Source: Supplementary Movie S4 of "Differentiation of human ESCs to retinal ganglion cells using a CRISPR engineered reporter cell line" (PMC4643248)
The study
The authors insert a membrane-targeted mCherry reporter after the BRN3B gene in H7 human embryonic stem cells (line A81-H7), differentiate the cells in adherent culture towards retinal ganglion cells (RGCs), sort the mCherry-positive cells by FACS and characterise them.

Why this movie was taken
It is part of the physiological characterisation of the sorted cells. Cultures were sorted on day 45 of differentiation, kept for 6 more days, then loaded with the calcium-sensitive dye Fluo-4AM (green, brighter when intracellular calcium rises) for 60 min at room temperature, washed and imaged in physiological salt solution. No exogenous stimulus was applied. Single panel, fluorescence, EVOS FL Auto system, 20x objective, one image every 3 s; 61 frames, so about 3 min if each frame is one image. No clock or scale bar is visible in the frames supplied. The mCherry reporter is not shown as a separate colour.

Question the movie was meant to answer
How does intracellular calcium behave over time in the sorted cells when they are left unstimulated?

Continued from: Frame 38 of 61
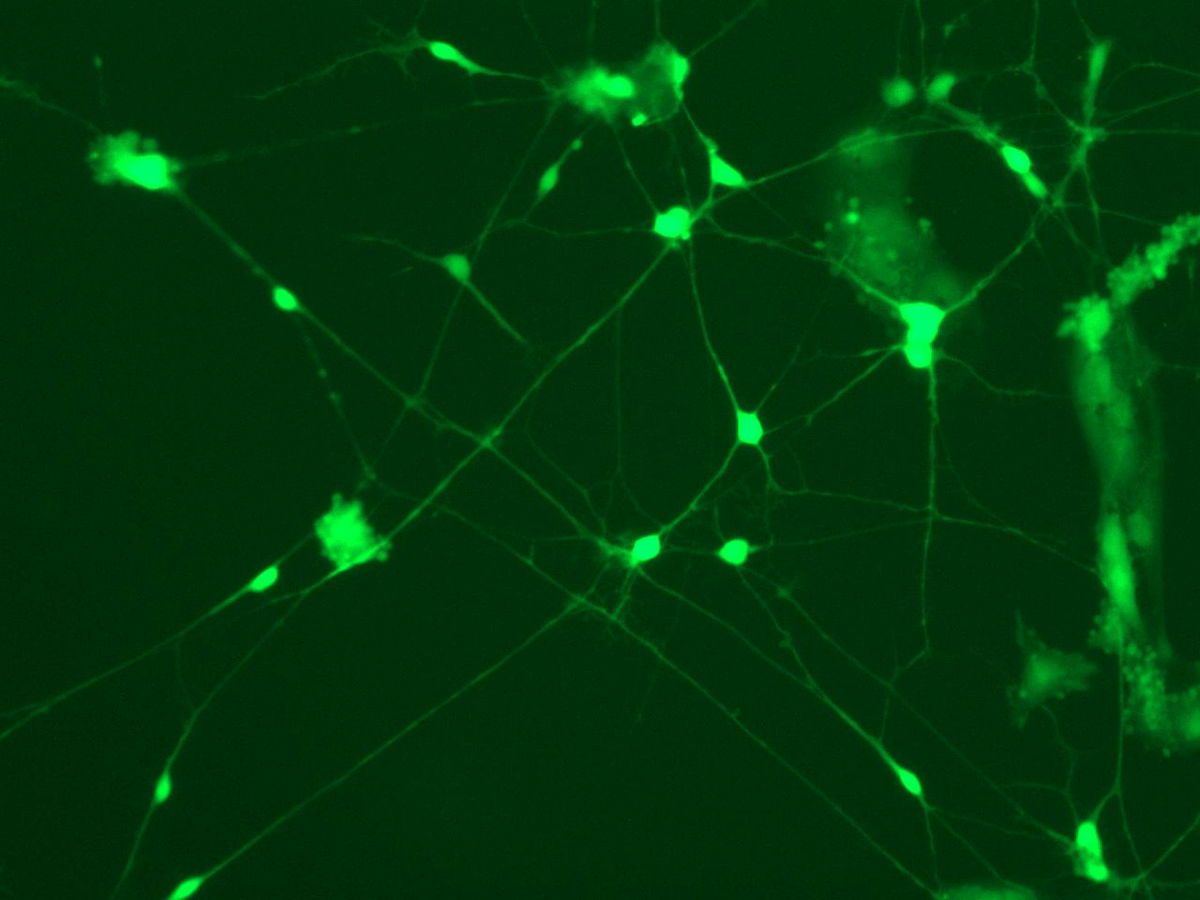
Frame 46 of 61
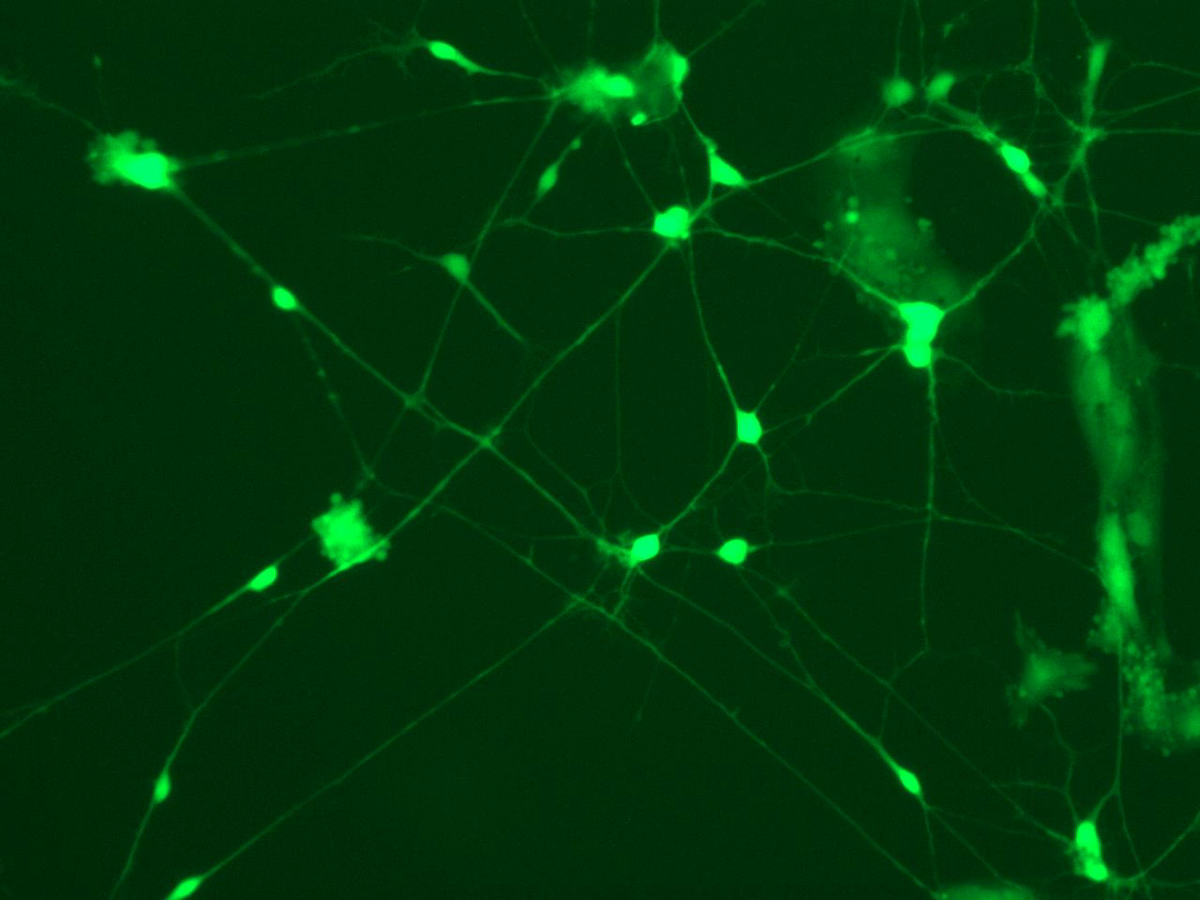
Three neighbouring cells fire one after another, the closest the culture has come to a shared event. The second aggregate's neurites rise first, including the outer half of the beaded neurite; 3 s later the upper aggregate's set rises, namely the inner half of the beaded neurite, the neurite descending from the aggregate and its continuation along the crossing bundle; 3 s after that the pair's link rises together with the neurite on the far side of the linked soma. The beaded neurite thus carries signals from two cells whose processes overlap. For both aggregates this repeats a burst seen more than a minute earlier, again with the second aggregate leading, although by 9 s that time.

Synaptic drive from one aggregate to the other could produce this order, with spike bursts opening voltage-gated channels in each cell. Chance remains plausible, because the pair led rather than followed last time and each cell also fires alone. The single neuron fires its sixth burst just before the sequence and is recovering during it, so it is not recruited.

The hooked process of the small neuron below it fades, consistent with calcium clearance and against a general focus or lamp change. This is a local sequence, without a network-wide wave.

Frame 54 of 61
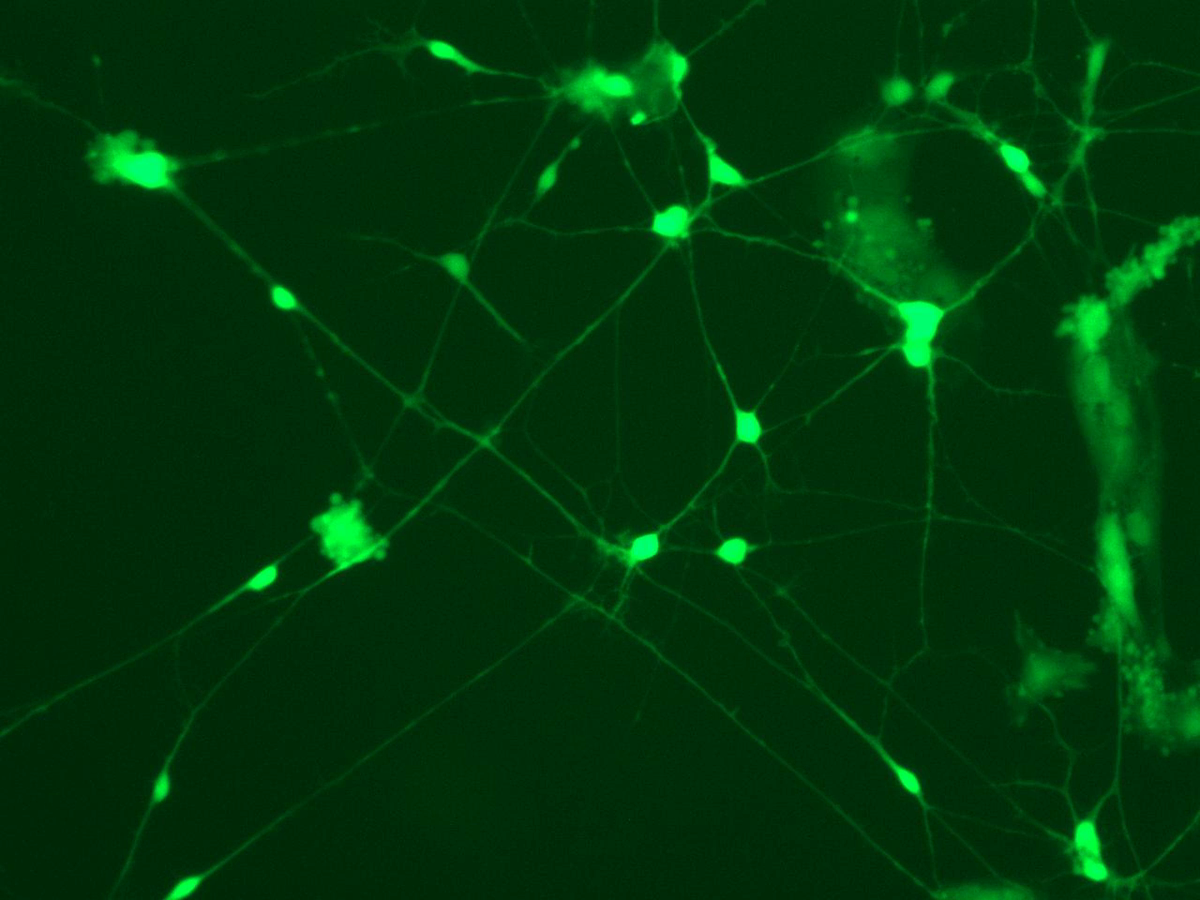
The circuit around the single neuron is recovering. Its thin lower branch, kept raised by bursts 12 to 21 s apart, now falls back to about its first resting level as no new burst arrives. The plateau therefore came from repeated firing, and once firing paused, extrusion and ER uptake could clear the calcium. The upper aggregate's neurites fade too, more slowly.

Other cells fire during this recovery. The small neuron beside the granular clump brightens at its soma edge together with its long outer process, within one 3 s step. The neurite set linking the pair to the neuron beyond the granular material gives a small extra rise while still elevated from its last burst, and the second aggregate's neurites rise modestly soon afterwards.

The small neuron below the single neuron is probably having a second burst: its hooked process, which had faded, brightens by more than a third over about 6 s, and its descending neurite rises with it, some 54 s after the first burst. Such a gradual rise could reflect several bursts in succession or slower entry in a fine process. Activity is again local and staggered, and bright somata could hide further changes.

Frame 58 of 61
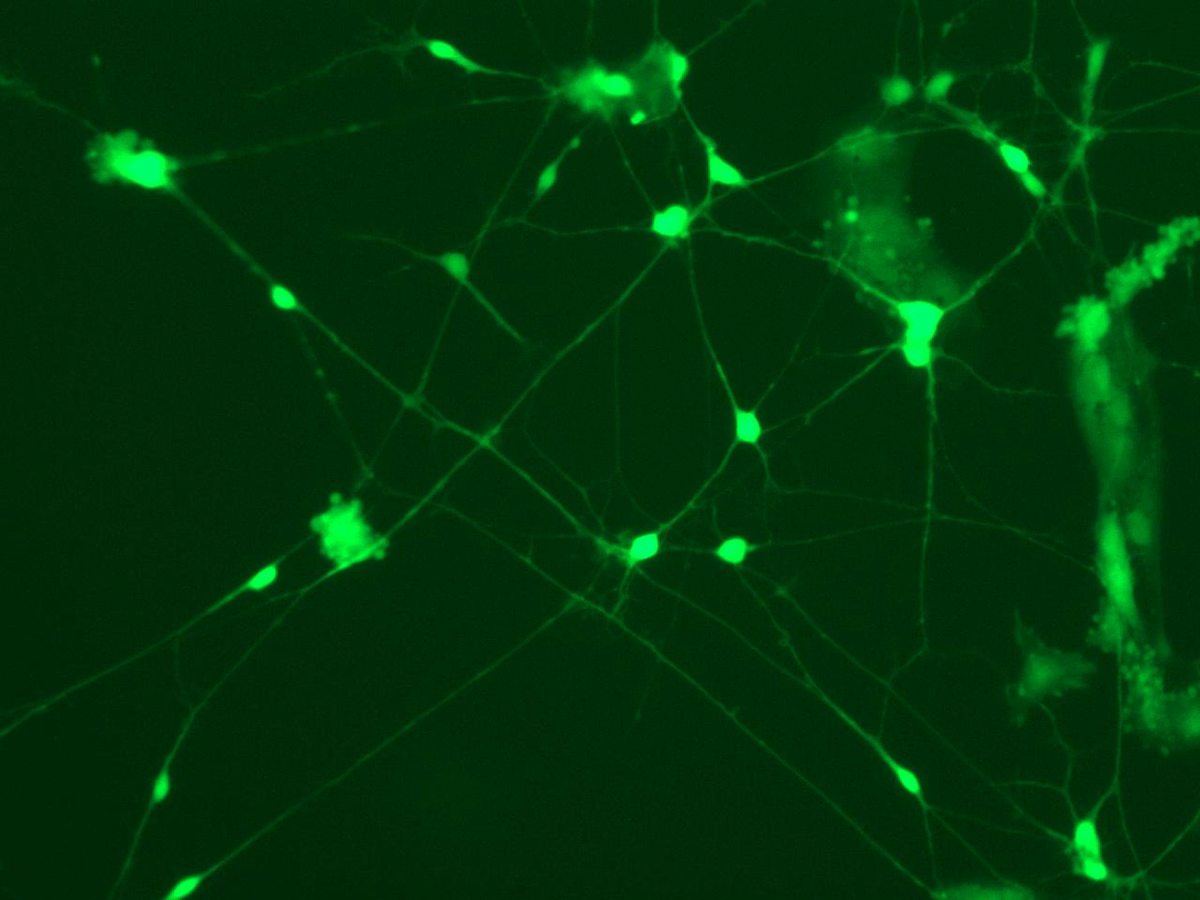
The circuit is in a relatively quiet spell, dominated by recovery. Over about 12 s no soma near the pair shows a large new rise. The pair's link brightens slightly in the first image and fades again, and a short neurite beyond the granular material rises near the end. The single neuron's thin branch stays at its resting level, and the beaded neurite between the two aggregates continues to dim.

The hooked process of the small neuron below the single neuron reaches its peak and then loses more than half of its rise within about 9 s. A rise followed by this decline is what a calcium transient should look like, so this cell has now burst at least twice. Its descending neurite has not yet clearly fallen, perhaps because it is bundled with other fibres.

Quiet is expected between spontaneous bursts: once entry stops, pumps, exchangers and ER uptake return the cytosol toward rest. It does not mean the cells have stopped firing, since isolated spikes or changes in near-saturated somata could be missed. The retained dye in thin processes gives no sign of acute membrane failure.

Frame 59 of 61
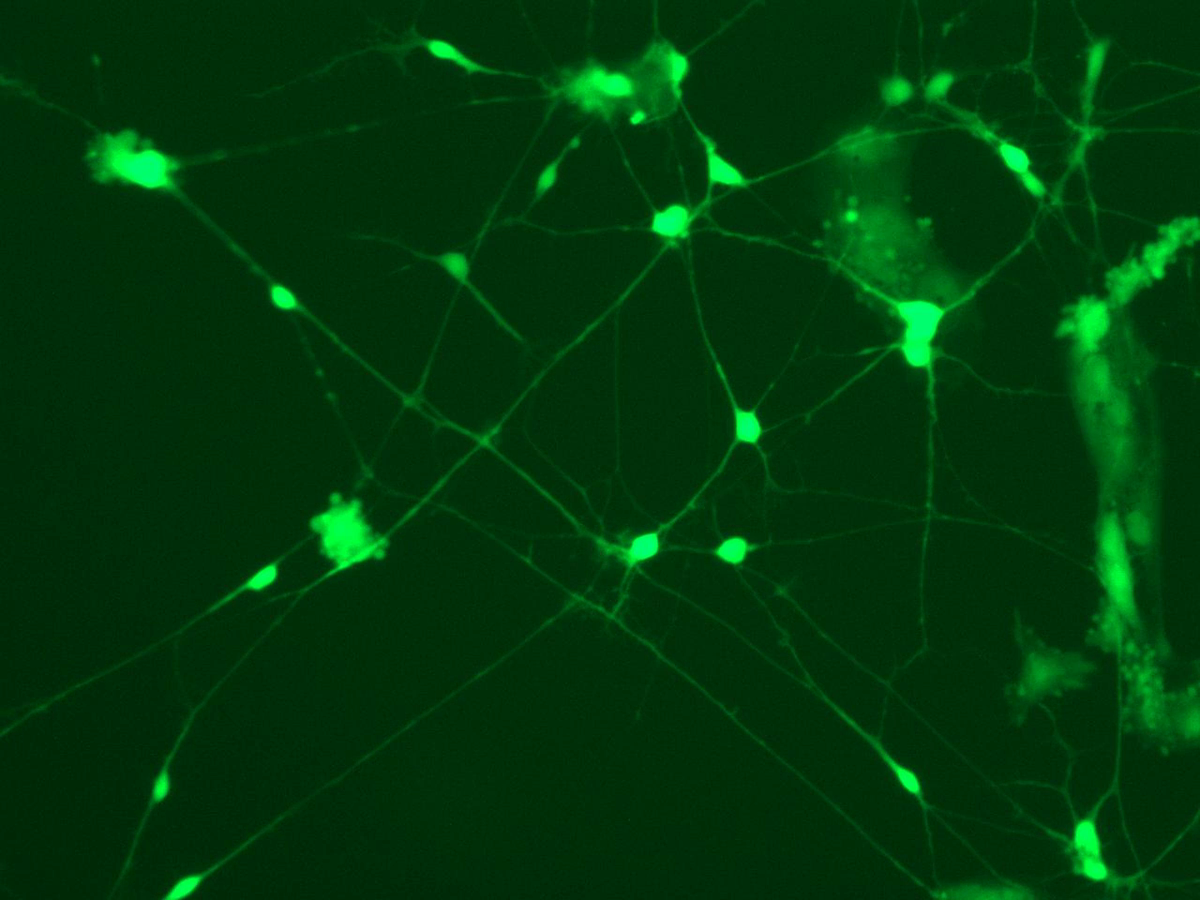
One fibre path becomes active again while the rest of the circuit stays quiet. The neurite rising from beside the single neuron brightens by about an eighth in this 3 s, as does the fibre on the single neuron's other side and the tuft of fine processes below, and the long neurite toward the granular clump rises slightly with them. This is the same path that lit as a unit in two earlier bursts, so it is probably a long neurite of another cell bundled along the single neuron. Its return, again within one image interval, fits a small spike burst and voltage-gated entry. The whole field is about 5% brighter in this image, but that shared step cannot account for a rise confined to this path.

The single neuron's own thin branch does not clearly follow, so that cell is probably still silent. The pair's link and the neurites of both aggregates do not rise, and continue toward rest. The hooked process of the small neuron below the single neuron keeps fading after its second burst. The cells have therefore not lost excitability during the lull, and isolated spikes or changes in near-saturated somata could still be missed.

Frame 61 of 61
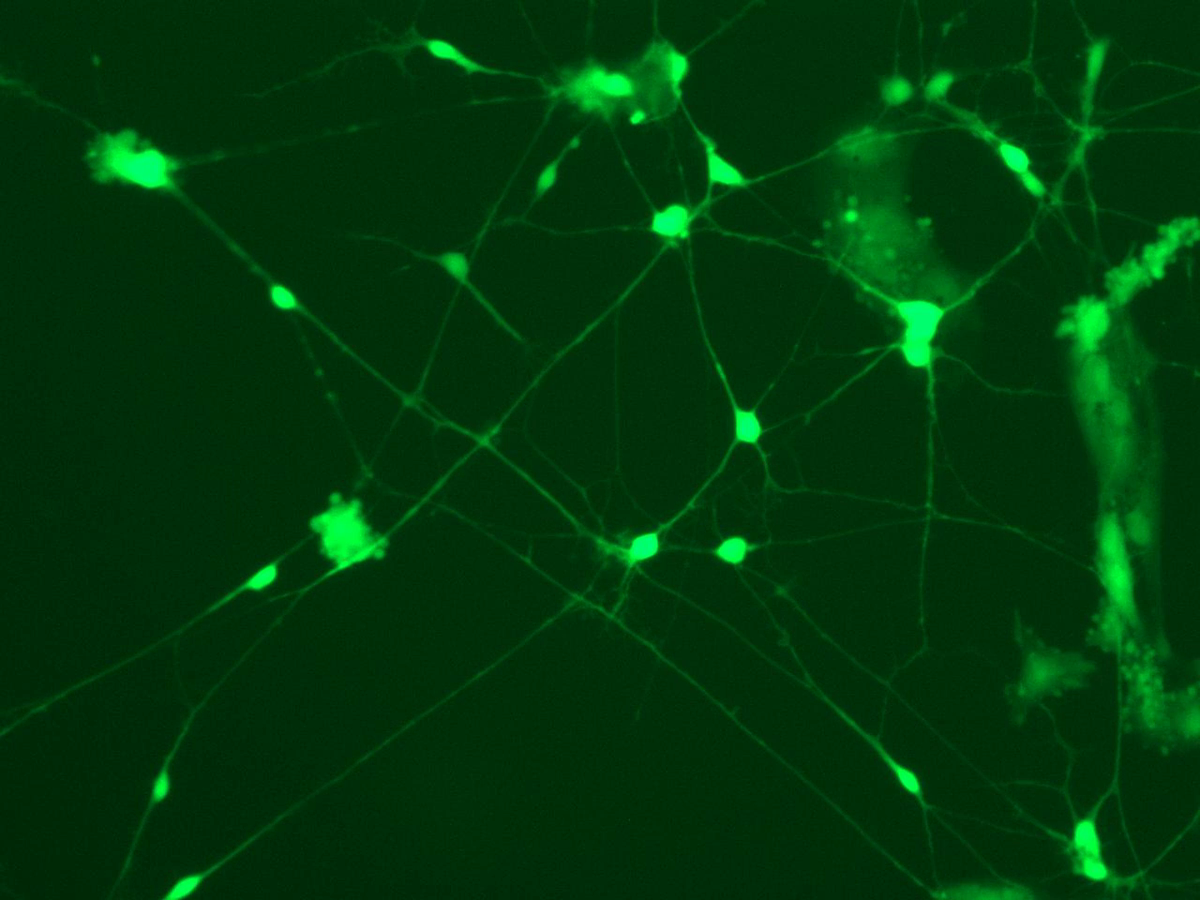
The single neuron next to the pair fires again, its seventh burst, after about 54 s of silence. Within one 3 s interval its thin lower branch brightens by about half, the edge of its soma rises slightly, and so do the neurite rising from it and the long process on its other side; the branch begins to fade in the last image. A rise through the whole cell repeats the pattern of its six earlier bursts and fits spiking with voltage-gated calcium entry, though ER release could add to it. Its earlier bursts came 12 to 21 s apart, so this cell groups its bursts into an active period with a pause.

The pair's link and the aggregates' neurites do not join in, which argues against a focus or lamp shift and for local activity. Over about 3 min, many of the unstimulated cells thus show repeated calcium transients, each on its own schedule, with one sequence across three neighbouring cells but no network-wide wave. In the developing retina, starburst amacrine cells drive the later cholinergic waves (PMC9938278); a sorted culture probably has few of these, which could be why no wave appears. Without channel or synaptic blockers, neither the calcium source nor coupling is established.

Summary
These sorted BRN3B-reporter cells form a sparse neuronal network, and many of them raise cytosolic calcium repeatedly without stimulation. Spike bursts probably open voltage-gated channels; pumps, exchangers and ER uptake then lower calcium.

Activity is present from the first images, when the long neurite near the granular clump brightened and the second aggregate's neurites were already fading. A long process through the paired neurons rose at 12 s and recovered slowly. The neurite set linking the pair to the neuron beyond the granular material rose at 15 s and again near 33, 57, 66, 84, 132 and 153 s, some of these weakly. The single neuron was silent until 42 s, then burst at 42, 57, 78, 96, 108 and 123 s, paused, and burst again at 177 s. The small neuron beside the upper aggregate rose at 36 s and several times later. The second aggregate rose at 39 and 126 s and weakly near 156 s, and the upper aggregate at 48 and 129 s. The hooked process of the small neuron below the single neuron rose near 99 s and 153 s. Times assume 3 s per frame.

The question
Left unstimulated, the cells show calcium that usually rises within one 3 s interval along a whole neurite tree and loses half its rise in roughly 6 to 26 s, at different times in different cells. The clearest evidence is the single neuron's seven bursts and the pair's repeated ones. No wave crossed the network, and eight followed neurite sets did not fire together more often than chance would predict, though with few events this test is weak. Near-saturated somata hide changes, 3 s sampling misses single spikes, and the whole field changes brightness in steps near 3, 15 and 174 s that are not biological. Without blockers or visible mCherry, the calcium source, the active fraction and the identity of each active cell remain unknown.

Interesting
1. The single neuron bursts every 12 to 21 s for about 80 s, then pauses for 54 s. This could be an intrinsic pacemaker with slow adaptation, or recurrent input. I am confident of the timing but not of the cause. Faster imaging with patch recording, before and after synaptic blockers and tetrodotoxin, would separate these.

2. The neurites on both sides of the linked neuron rise and fall together, along with the pair's descending process, while the linked neuron's clump-side neurite does not. One long neurite of a paired cell passing the linked soma explains this better than coupling. The pair's other long process rises clearly only once and decays about two to three times more slowly, so the two adjacent somata are probably separate cells with different clearance. Confidence is moderate; filling one soma with a tracer would test it.

3. The second aggregate, the upper aggregate and the pair fire 3 s apart in turn near 126 to 132 s, and the aggregates fired in the same order before. Synaptic spread is possible but confidence is low, because the pair led the first time. In embryonic mouse retina, early waves need both gap junctions and nicotinic receptors (PMC9988258), so longer recordings with blockers of each would be a useful test.

